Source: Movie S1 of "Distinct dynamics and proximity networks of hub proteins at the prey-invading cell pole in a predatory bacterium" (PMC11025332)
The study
The authors follow two proteins known as polar "hubs" in other bacteria, RomR and DivIVA, through the life cycle of Bdellovibrio bacteriovorus. This predatory bacterium enters another bacterium, grows there as a filament, and divides into several daughter cells (non-binary division) that leave the prey remnants.

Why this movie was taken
It compares both proteins in the same predator inside one infected prey cell (a bdelloplast). Predator strain GL1471 makes DivIVA-msfGFP (green) and RomR-mCherry (magenta), each as a single copy from its native locus; no treatment is stated. The prey is E. coli GL655 (its genotype is not given in the text). Predators and prey were mixed for 45 min, then imaged live on an agarose pad at 27°C, one frame every 2.5 min. The movie has 171 frames, so it spans about 7 h. It is a single panel: the fluorescence is overlaid on what appears to be the phase contrast image. No clock or scale bar is visible in the two frames seen.

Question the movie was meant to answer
Where is each protein in the predator over time inside the prey, and does its signal change?

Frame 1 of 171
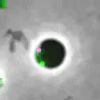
The system is one Bdellovibrio bacteriovorus cell living in the periplasm of an E. coli cell that it has rounded into a bdelloplast. Normally the predator breaks down the prey's contents, grows as an undivided filament while copying its chromosome repeatedly, then divides at several sites, usually into three to six daughters in E. coli (PMC10294633). Every division creates new poles, so each daughter must rebuild a front and a back. DivIVA, a coiled-coil scaffold, and RomR, a polarity regulator known from Myxococcus, could help mark those ends. Earlier work placed RomR at the predator's invasive, non-flagellated pole (PMC6428892) and DivIVA at both poles of free-swimming and early growing cells (PMC7186360). The two fusions, made from their native loci, let us follow where each protein sits and how its signal changes as the cell outgrows its original two-pole layout.

At this point invasion is complete and growth is at an early stage: the prey is round and phase-dense, and a short, slightly curved predator lies along its inner edge. Its polarity is already clear, with RomR in a compact focus at one end and DivIVA concentrated at the other, plus a weaker DivIVA signal along the body between them. If RomR still marks the invasive pole, this DivIVA cluster is probably at the formerly flagellated one, though no flagellum is visible to confirm this. No septa or daughters are evident yet.

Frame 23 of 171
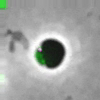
About 55 minutes on, the predator is still a short, single curved cell against the prey's inner edge, with no clear elongation and no constrictions. It is probably still digesting its host and preparing to replicate its DNA rather than extending fast. The prey stays dense, so most of its contents remain unused.

RomR keeps its preference for the original pole. Its focus dimmed, was nearly lost at times and is visible again there now, which could reflect a small, dynamic cluster or simply the pole drifting out of focus.

DivIVA is less one-sided than I first described: it repeatedly appeared at the RomR pole too, where the pale overlap now suggests both proteins sit close together. At the opposite pole its focus has waxed and waned and now barely stands out from the signal along the body. DivIVA may be exchanging between poles and body, or new protein may be filling the cell; these frames cannot separate the two.

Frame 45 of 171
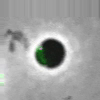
The predator is still in its slow early growth phase. Almost two hours into the movie it remains one short, curved cell with no constriction, its length barely changed. The notch between predator and prey becomes shallower abruptly, between two consecutive frames at about 1 h 45 min, so a focus change explains that rounding better than the predator suddenly filling out.

RomR is becoming easier to see at its original pole. Until about 1 h 30 min its focus is faint and often lost beside the bright halo, whereas from then on it stands out in most frames, always at the same end. The predator may have begun adding RomR to a stably anchored cluster. The change begins before the focus step, but the cluster moving clear of the halo could contribute.

DivIVA is declining and stays less committed: its signal in the cell is now roughly half of what it was at the start, through dilution, turnover or bleaching. Its focus opposite RomR sharpens and then fades back into the patchy body signal, while some signal persists beside RomR. Part of the pale overlap I read as co-localization may be the phase halo, so close contact remains unproven. No new site has formed, consistent with a cell that has not yet made new poles.

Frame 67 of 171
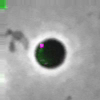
The predator is building up RomR at one pole while the rest of the cell stays undivided. RomR's focus flickers strongly from frame to frame, but its average brightness keeps climbing through the interval and is about three times higher by 2 h 45 min, always at the same end. New RomR is probably being made and captured by the existing polar cluster, although recruitment of dispersed protein, or that pole moving into better focus, could add to it.

DivIVA goes the other way: its signal keeps weakening into a patchy haze along the body, and the patch beside RomR is no longer distinct. Dilution, lower production, redistribution or bleaching could explain this.

Faint pale specks now recur near the opposite end. They may be a little RomR at a second site, but they shift and are too weak to call a new pole. The focus has moved slightly along the prey's edge, possibly early elongation; no constriction is visible, and the prey remains dense.

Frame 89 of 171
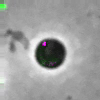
The predator is now probably elongating as a single filament that curls along the prey's inner edge. Between 2 h 45 min and 3 h 40 min the DivIVA haze reaches progressively farther around the bdelloplast, away from the RomR pole, while the RomR focus itself shifts only slightly the other way. The cell's outline is hard to see against the prey, so I infer this growth mainly from the two proteins. A faint paler area in the prey's interior by the end may reflect consumed contents.

RomR keeps its main focus at the original pole, brightening modestly until about 3 h 15 min and then flickering without a further sustained rise. A real second population now appears: at 2 h 50 min a patch toward the distal end briefly outshines the polar focus, and weaker specks then recur along the body and farther around. They change position between frames, so they could be transient clusters of newly made RomR rather than established poles. In earlier work RomR also became bipolar as the predator elongated (PMC6428892), and this may be an unstable form of that state.

DivIVA remains patchy and dim, with brief brighter patches in the distal half but no lasting focus. No constriction is visible.

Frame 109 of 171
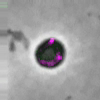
The predator is now accumulating RomR well beyond its original pole while it grows as an undivided filament. Between 3 h 40 min and 4 h 30 min, the scattered specks I was unsure about become a broad, brighter band along the filament's distal half, so they were an early sign of a real second population. The total signal appears to rise while the polar focus persists, which suggests new synthesis rather than RomR simply leaving that pole. The band's brightest part shifts between frames, so RomR is probably still mobile there. The bright patch near the presumed distal end at 4 h 30 min may be a new polar cluster, but needs to persist.

The original RomR pole advances along the prey's edge, through growth, sliding or both. A paler centre inside a dark rim fits a curled filament around depleted prey, and the bdelloplast becomes slightly angular, perhaps pushed by the filament.

DivIVA stays faint and spread around the rim, with no lasting focus. No constrictions are resolved, so RomR's rise precedes visible division.

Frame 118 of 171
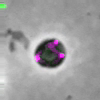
The predator is now gathering RomR from a diffuse band into discrete clusters, probably organising the ends of its future daughters. Over about 22 minutes it goes from one lasting RomR focus to three. A new focus forms by about 4 h 38 min on the opposite side of the bdelloplast from the patch I called a possible distal pole, and it persists while the nearby band fades. This favours capture of existing RomR, but the summed RomR signal also rises by more than half, so synthesis probably continues. The earlier patch fluctuates and dims without disappearing, then becomes a compact, bright focus at the same place by 4 h 50 min and is still there in the current frame.

The new focus lies part-way along the arc of filament between the original pole and that patch, so it is better placed for a future division site than for an end. The patch could mark the old opposite pole or another division site: diffuse RomR forms a strand running from it across the interior toward the original focus, so the filament may extend beyond it and fold inward. A paler gap now opens between these two foci at the prey's edge, outside the strand, from bending or early separation; no constriction is clear.

DivIVA remains a faint haze without matching foci.

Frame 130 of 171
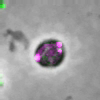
The predator holds three RomR clusters through to about 5 h 22 min and adds no lasting fourth, so it is probably maintaining captured RomR while the filament rearranges. Two foci on the same side of the bdelloplast draw together by moving toward each other along the prey's edge, while the third stays put, so the bdelloplast is not simply rotating. The filament is probably sliding or coiling more tightly as it fills the prey. The pale gap between the pair closes, which weakens my suggestion of early separation there.

RomR outside the foci spreads from a band into a grainy signal across most of the interior, so a substantial pool remains uncaptured. This fits a filament now packing the bdelloplast. The summed RomR signal stops rising at about 5 h, so its build-up may be ending.

DivIVA may be returning to the ends: the foci turn paler from about 5 h 8 min, and by the current frame all three are, even inside the dark rim where the phase halo explains it less well. That suggests overlap with RomR, but needs to persist.

The filament also begins to look segmented. From about 5 h 20 min a pale diagonal line and a second pale line roughly parallel to it separate dark bodies in the interior, and a faint notch appears between two of them at the prey's edge. These may be boundaries between neighbouring coils or early division sites; no single constriction or separate daughter is resolved.

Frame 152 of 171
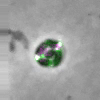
The predator is now bringing DivIVA back as its filament appears to divide into daughters. The pale lines in the bdelloplast interior widen, so that lower and side lobes are set apart from the upper mass by about 5 h 35 min, and the gap between those two lobes at the prey's edge grows steadily paler. The diagonal line that crossed the upper mass fades for a time and is back in the same place by 6 h 10 min. These are probably separating cell bodies, although no single constriction can be followed and overlapping bodies cannot be counted.

DivIVA rises in the cell bodies and at discrete sites. It builds up on the persistent RomR foci on both sides, supporting the overlap I suggested earlier. From about 5 h 45 min it also gathers in gaps between lobes, including a new focus near one RomR cluster, probably at septa or newly made poles. In the gap at the prey's edge DivIVA rises without any lasting increase in RomR. The bodywide rise suggests new synthesis as well as recruitment.

RomR came first: its clusters predate DivIVA's return. Its paired foci merge into one elongated cluster, then partly resolve again, while its diffuse pool shrinks, perhaps through capture, turnover or bleaching. A small RomR spot at the edge gap fades, so that site still lacks a lasting RomR focus.

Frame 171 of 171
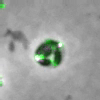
The predator now looks divided into tightly packed daughters that have not yet left. From about 6 h 25 min three dark lobes settle around a pale central space and hold their shape to 7 h 5 min, although overlapping bodies still prevent a reliable count. The upper gap seen at 6 h 17 min drops out of view by 6 h 25 min. Because it had already appeared, faded and returned in the same place, it may be a real boundary between overlapping bodies that shows only at some positions or focal levels, so the upper lobe could hold more than one daughter.

DivIVA keeps rising until about 6 h 45 min and then levels off, ending well above its mid-growth level. It persists where lobes meet. Its focus beside one RomR cluster strengthens, and another site keeps DivIVA without lasting RomR, which fits new poles or septal remnants holding DivIVA first.

RomR consolidates into two main clusters, both overlapping DivIVA. The paired foci become one by 6 h 25 min, which nearly vanishes at 6 h 40 min and then returns, probably through cell or focus movement. Diffuse RomR keeps fading, but no matching new foci appear. No cell escapes the bdelloplast, so release, and whether each daughter acquires RomR, lie beyond this movie.

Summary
A *Bdellovibrio* cell converts its prey's contents into an undivided filament, then splits it, so two original poles must become many. At the start this predator lay against the prey's inner edge, with RomR focused at one end and DivIVA mainly at the other, though DivIVA soon appeared at both. It changed little in length for almost two hours. RomR built up at its original pole from about 1 h 30 min, while DivIVA declined from the start to a haze. The filament probably elongated around the prey's edge, and by 4 h 30 min RomR also filled a distal band as the prey's centre paled. New synthesis probably fed this pool, which then condensed into three clusters by 4 h 50 min. Pale lines appeared between dark bodies from about 5 h 20 min and lobes were set apart by about 5 h 35 min, probably dividing cells, while DivIVA rose and gathered in gaps and on RomR clusters. By 7 h 5 min tightly packed, apparently divided daughters remained inside the bdelloplast. I could see three lobes, perhaps hiding a fourth body, but could not count daughters securely or see them leave.

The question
The movie answers this partly. RomR begins as one focus (frame 1), brightens (frames 38–67), appears fitfully toward the distal end (from frame 69), spreads along the filament (frame 109), gathers into three clusters (frames 118–130) and ends mainly in two (frame 171). DivIVA begins mostly opposite RomR with some body signal (frame 1), also visits the RomR pole (from frame 4), falls to roughly half by frame 45, fades further during growth (frames 67–109), then returns in bodies, between lobes and beside RomR (frames 130–163) and levels off. Both signals therefore change in place and strength, with RomR rising first. The overlay gives no protein amounts, and focus, bleaching and the phase halo affect brightness; where both proteins overlap, the colours turn pale and are hard to separate. Old poles, new poles and septa cannot be assigned securely in the coiled filament.

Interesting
1. RomR is diffuse before it clusters. Future poles may capture a pre-made pool. I am fairly confident of the sequence, less so of capture, because the total RomR signal was still rising as the clusters formed. Photoconverting RomR in the band and tracking it would separate capture from new synthesis.

2. DivIVA and RomR overlap in the late clusters, while another DivIVA site, in the gap between two lobes, lacks lasting RomR. DivIVA might mark every new pole but RomR only the future invasive ones, or RomR may arrive after the movie ends, or neighbouring daughters' poles may simply abut. My confidence is moderate for the overlap and for the DivIVA-only site, low for the cause. Septum and membrane labels in 3D super-resolution, followed through release, could distinguish these; a DivIVA deletion would test whether RomR placement needs it.

3. The original RomR pole travels along the prey's edge, by roughly a third of the circumference up to about 5 h 30 min, so that end is probably not fixed to the prey wall. I am fairly confident for the later part: one of the newer RomR foci stays put while another moves the opposite way (frames 112–130), which rotation of the whole bdelloplast would not produce. Labelling the prey wall or entry site would give a fixed reference and show whether the filament slides or grows.

